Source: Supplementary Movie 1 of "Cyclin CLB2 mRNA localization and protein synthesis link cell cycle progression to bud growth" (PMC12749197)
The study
The authors image the mRNA and protein of CLB2, a B-type cyclin gene needed for progression through mitosis, in single fixed and living Saccharomyces cerevisiae cells, and ask whether its expression is related to cell growth.

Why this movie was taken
It is part of the basic description of CLB2 mRNA in living, unsynchronized cells without mutations in the mRNA or its transport machinery (BY4741 background). The endogenous CLB2 gene carries 24 MS2 binding sites (MBSV6) in its 3' UTR, and the mRNA is detected with GFP-tagged MS2 coat protein, shown in black on a light background. The bud neck protein Cdc10, tagged with tdTomato, is magenta and serves to follow budding and division. Single panel; each frame is a maximum projection of 13 planes 0.5 µm apart, 50 ms exposure, taken every 2 min. The printed clock runs from 0 to 120 min. Scale bar 3 µm.

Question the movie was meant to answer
When during the cell cycle is CLB2 mRNA present in living cells, and how is it distributed within them?

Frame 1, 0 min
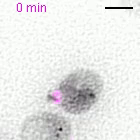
Budding yeast divides by building a daughter as a bud, and the septin Cdc10 forms a collar at the neck between the two from around bud emergence until division. Clb2 is the B-type cyclin that activates Cdk1 for mitosis. Other work shows that Mcm1, Fkh2 and Ndd1 switch on its gene from about late S phase and G2, that the mRNA is lost as mitosis ends, and that the APC/C destroys the protein as anaphase proceeds (PMC3112166). Here each CLB2 transcript carries MS2 loops that gather coat protein-GFP, so mRNA should appear as puncta above a haze of unbound coat protein. With Cdc10 as the cell-cycle reference, the movie can show when the transcripts appear and whether they stay in the mother or enter the bud.

The central cell has recently budded: Cdc10 marks the neck of a very small bud, which suggests S phase, though DNA is not labelled. Its GFP is mostly diffuse, with one modest punctum in the mother, far from the neck, beside a darker patch. This could be early transcription or a few transcripts, but one frame cannot separate these from clustered coat protein. No distinct punctum is resolved in the bud. The neighbouring cell has two clearer puncta, so it probably already contains CLB2 mRNA, but its cycle stage cannot be read because it is cut off.

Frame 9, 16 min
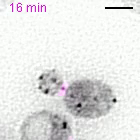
The cell is now making CLB2 mRNA and concentrating it in the growing bud. Puncta appear beyond the Cdc10 collar from 2 min, when the bud is still tiny, and first gather toward its tip. As the bud widens to about 2.5 µm they spread out, many near its edge, leaving roughly four to six at 16 min. The much larger mother stays mostly diffuse until late, when two bright puncta stand out, one inside the cell and one at the pole opposite the bud. Enrichment is therefore strong but not absolute.

Free diffusion should not favour so small a compartment. In other work, She2 and She3 link bud-bound mRNAs to the myosin Myo4, which walks along actin cables; that probably operates here. The punctum over the neck at 16 min could be a transcript in transit, though a single projection gives no direction. The inner mother punctum, seen near the same place since 10 min, may be a nuclear transcription site, but the nucleus is unlabelled.

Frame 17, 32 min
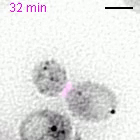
The cell keeps supplying CLB2 mRNA to its bud while the bud widens from under 3 to about 3.7 µm, consistent with G2 or early mitosis. Cdc10 remains a single collar, so there is no sign of the septin splitting that accompanies cytokinesis. Bud puncta change position between frames and often lie near the edge, as expected of mobile or transiently anchored mRNAs; in a faster recording from the same study, bud puncta rearrange within seconds, so sampling every 2 min cannot follow single molecules. Five to seven spots are detectable through most of the interval, but by 32 min fewer stand out and most are fainter. Dilution, focus or early decay could each explain this, so it is not yet clear loss.

The mother's inner punctum dims at 18 min, is clear again in mid-cell at 20 min, lies nearer the neck at 22 min, then fades to weak spots on that side by 28 to 32 min. This weakens my fixed transcription-site reading: it could be one moving particle, bursts in a nucleus moving neckward, or transcripts heading to the bud. The far-pole punctum persists, possibly as retained mRNA or aggregated coat protein. A probable vacuole now excludes GFP from that half of the mother.

The neighbour's dominant punctum becomes larger, perhaps through clustered transcripts or active transcription.

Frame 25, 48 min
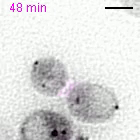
The cell is now clearing CLB2 mRNA from its bud as it nears the end of mitosis. Several bud puncta at 32 min fall to one by 38 min; that one moves to the bud tip, and a weaker second appears at 48 min. The loss outpaces the bud's slight growth, so dilution cannot explain it, and the persisting haze and bright far-pole punctum argue against bleaching. Decay exceeding supply is most likely, which settles the earlier doubt.

From about 40 min the Cdc10 collar widens, and by 44 min it resolves into two parallel bands across the neck, which pale through 48 min. In other work the septin collar loses signal as it splits, under control of the mitotic exit network (PMC11433133), so the cell is probably at mitotic exit. The bud's puncta therefore fell about 6 min before the collar visibly reorganized.

A punctum on the mother's side of the neck brightens at 36 to 38 min, persists, moves deeper and elongates. A nuclear transcription site, clustered transcripts or an aggregate could explain it; continued transcription would mean that bud mRNA falls before synthesis fully stops. Trapped decay fragments are less likely, because this version of the MS2 array was modified to avoid stabilizing them (PMC13380965). The far-pole punctum outlasting this clearance makes an aggregate more plausible.

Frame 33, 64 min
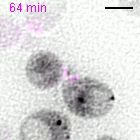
The pair has completed the septin changes of cytokinesis, and both cells are probably preparing new bud sites. The two pale Cdc10 bands move apart until, by 52 min, one lies on each cell with a clear gap between them. From 56 to 64 min, compact Cdc10 patches brighten on mother and daughter beside the old neck and face each other. This suggests fresh septin assembly, as expected from axial budding in haploids like BY4741, rather than simple persistence of the old rings. Faint GFP between the two patches at 64 min could be an emerging bud, but it is unresolved and could belong to either cell.

The daughter loses its last clear CLB2 punctum after 50 min and stays diffuse, so little or no detectable mRNA is carried into its G1.

The mother's inner punctum instead enlarges, brightens and shifts position. Its persistence past division makes leftover mitotic transcription less convincing; clustered transcripts, an aggregate or renewed transcription remain possible.

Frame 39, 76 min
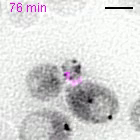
The mother has entered its next cycle and is again accumulating CLB2 mRNA in a new bud. The faint GFP at 64 min proves to be bud growth, reaching about 2 µm by 76 min. Weak spots lie in it from 66 min, and several distinct puncta are present by 74 min. This repeats the first cycle: detectable mRNA returns early, while the bud is small, probably during S phase, and concentrates there. A punctum just inside the mother's side of the neck at 68 min is absent at 70 min, compatible with transport into the bud, though its path is untraced.

The daughter may be budding too. The Cdc10 patch facing the mother's stays close outside the daughter's edge, about 2.4 µm from its centre, and grows brighter, as a new septin ring would. Spots appear over it from 70 min. If it marks a daughter bud projected over the mother's, some of these puncta belong to that bud; if it lies on the mother's bud, the daughter is still unbudded in the longer G1 of a small newborn cell. The daughter's own body shows no clear puncta.

The mother's inner punctum elongates, then shrinks, possibly reflecting clustered transcripts or changing transcription. The pole punctum slides along the periphery, so it is not fixed there.

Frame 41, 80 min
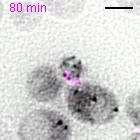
The budding region beside the mother gains CLB2 mRNA, widening from about 2 to 2.4 µm and holding several distinct puncta from tip to neck by 80 min. Few stand out at 78 min, probably because bud or particles moved during the stack, so the rise is clearer from 76 to 80 min than frame by frame. A short streak at the tip could be a moving transcript or several side by side. Two spots over the Cdc10 patch next to the daughter barely move. They may be held there, be Cdc10 signal leaking through, or be mRNA in a small daughter bud overlapping the mother's, in which case the count in this region overstates what the mother's bud contains.

The mother now shows new puncta just inside the neck and deeper in its cytoplasm, as expected if newly made transcripts are awaiting transport, though none is seen crossing. Its inner punctum persists, so it remains unexplained.

The neighbour's large punctum again resolves into two that separate by 80 min, as it has at intervals before, favouring clustered particles over a single transcription site. The daughter's body still shows no clear puncta.

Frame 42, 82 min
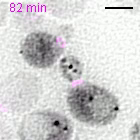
The daughter has come away from the mother and shifted about 3.8 µm past the new bud within 2 min. It cannot crawl, so release of a residual wall attachment or passive displacement is likely. The Cdc10 patch that faced the mother's travels with it, still just outside its edge and now looking ring-like. The daughter therefore did assemble its own bud-site ring beside the old neck, as axial budding predicts, and it has been progressing toward or through bud emergence alongside the mother. Faint GFP beyond the ring could be its small bud, out of focus. If so, that bud overlapped the mother's bud until now and inflated its puncta count.

Now clear of that overlap, the mother's bud still holds one bright and several weaker CLB2 puncta above a single, well-defined Cdc10 collar, so the enrichment is real. The mother's neck-side punctum has gone, compatible with delivery into the bud, but its path is unseen. Her inner and pole puncta persist.

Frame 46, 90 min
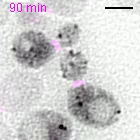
The daughter is in its own budding cycle and, like the mother, concentrates CLB2 mRNA in its bud. By 84 min a bud about 2 µm wide comes into view beyond the daughter's Cdc10 ring. It cannot have grown that much in 2 min, so it probably rotated into focus, and the daughter probably started budding only shortly after the mother. Its puncta vary from frame to frame, with one bright near the tip at 86 min and others at the rim at 90 min, while the daughter's body stays mostly diffuse apart from a persistent spot at the far pole.

The mother's bud widens to about 3 µm, and its puncta become weaker and more peripheral, though four to six or more remain detectable in each frame. Both Cdc10 collars remain single, so neither cell shows cytokinesis. In the mother, a bright punctum lies near the neck at 88 min but deeper at 90 min. The usual inner punctum is missing from its place at 88 min, so this is probably that same particle, and it is not moving steadily budward. The neighbour's two puncta come back together, again suggesting mobile particles.

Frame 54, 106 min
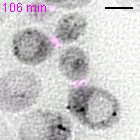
The mother is ending her second round of CLB2 expression as she did her first. Her bud still holds about five puncta at 96 min and only two at 98; at 100 and 102 min a single spot remains, at the tip, and none is distinct at 106, while the bud grows only slightly. Decay again probably outpaces supply, and a last tip punctum again outlasts the rest. The bulk of the puncta lasted roughly 35 min from budding, as before. Her Cdc10 collar pales and turns patchy from about 100 min, so clearance again precedes visible septin remodelling; two rings are not resolved yet. A broad GFP-rich patch in the bud at 106 min is unlike a single mRNA and could be the nucleus or denser cytoplasm.

The daughter's bud lags behind: it widens to about 3 µm and still shows several puncta up to 102 min, the brightest near its tip, then one clear spot at 104 and only weak spots at 106. Her Cdc10 collar stays compact, suggesting a slightly earlier stage.

The mother's inner and pole puncta survive this second clearance, and extra peripheral puncta appear in both cell bodies. These long-lived particles probably include aggregates, though clustered or retained mRNA is not excluded.

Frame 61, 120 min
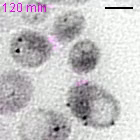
The mother completes her second division, and the new daughter receives little or no detectable CLB2 mRNA. One punctum shows near the neck in her bud at 108 min and none is distinct afterwards, only uneven GFP haze, probably dense cytoplasm around vacuoles. The pale Cdc10 collar resolves into two bands by 114 min, and at 116 min one band lies on each cell with a gap between them as the cells part, about 64 min after the same step in the first division. By 118 to 120 min a compact Cdc10 patch brightens on the mother, probably a new bud site as before. A punctum sits over or beside it in both frames, perhaps early mRNA for a third bud, but no bud is visible and it could be a long-lived particle.

The first daughter lags slightly: her collar broadens and turns patchy by 116 to 120 min, while her bud keeps zero to two puncta, one of them bright at the tip at 114 to 116 min, so clearance there is less complete.

Across both of the mother's cycles, CLB2 mRNA appears around budding, concentrates in the bud and disappears before cytokinesis is complete. The persistent mother-body particles stay outside that rhythm and remain unidentified.

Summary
Budding yeast makes CLB2 mRNA in pulses tied to budding and gathers much of it in the growing bud. At 0 min the mother has a tiny bud behind its Cdc10 collar. Puncta enter view in that bud from 2 min and reach about four to seven by 16-30 min. By 38 min they have fallen to one, with a second at 48 min, and none is clear after 50 min. The septin collar resolves into two bands by 44 min, and these lie apart on the two cells by 52 min. Mother and daughter then both assemble Cdc10 at bud sites facing each other. The mother rebuds by 64-66 min; her new bud holds several puncta, falls to two at 98 min and a single tip spot at 100-102 min, and her collar is fully separated again at 116 min, 64 min after the first. The first daughter's mRNA-containing bud becomes clear from 84 min, but it probably overlapped the mother's bud before that. Concentration in such small compartments argues for transport or anchoring, probably through the known She2/She3-Myo4 pathway; other work ties She2 to CLB2 mRNA transport (PMC11941160). Falling puncta numbers probably reflect decay outpacing supply. Some mother-body particles persist through both divisions.

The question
The movie answers it partly. CLB2 mRNA appears around bud emergence, is abundant through bud growth, and largely disappears late in the budded period, before visible septin splitting. It is enriched in the bud, often near the tip or edge, but not exclusively. The rise shows at 2-16 min and, with two buds possibly superimposed, at 66-80 min; enrichment is unambiguous in two separate buds at 90 min, and loss shows at 32-50 and 96-108 min. The near-empty second daughter at 120 min supports clearance before G1. S phase, G2 and mitosis are inferred, because DNA and spindle are unlabelled. Only one mother and one daughter were followed well, and no transcript was tracked across the neck: bud puncta rearrange within seconds in the study's faster recording, far quicker than the 2 min sampling here.

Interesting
Puncta reach the bud when it is barely formed, earlier than a gene known for late S/G2 activation might suggest. Basal transcription or early activation could explain this. A fixed-cell count places the CLB2 peak in G2, but small buds were often missed in its image segmentation (PMC11941160), so the earliest transcripts could be underrepresented there. I am moderately confident of the timing. Combining smFISH of nascent CLB2 RNA with an S-phase marker would test it.

Bud puncta vanish while a particle near the neck persists in the mother (36-48 min), and a single tip punctum outlasts the rest in both of the mother's buds. Decay may be faster in the bud, or synthesis may outlast it; the tip punctum may be protected or anchored. The loss is fairly certain, its cause is not. Rapid transcriptional shutoff, with decay measured separately in mother and bud, would distinguish these.

Bright inner and peripheral mother particles outlast both clearances, and the neighbour's come together and separate. They could be aggregates or clustered, retained mRNA; trapped decay fragments are less likely, because this MS2 array was modified to avoid stabilizing them (PMC13380965). Their persistence is fairly clear, though identity between frames was not always certain. Two-colour smFISH against the coding region and the MS2 array, plus a coat-protein-only strain, would identify them.

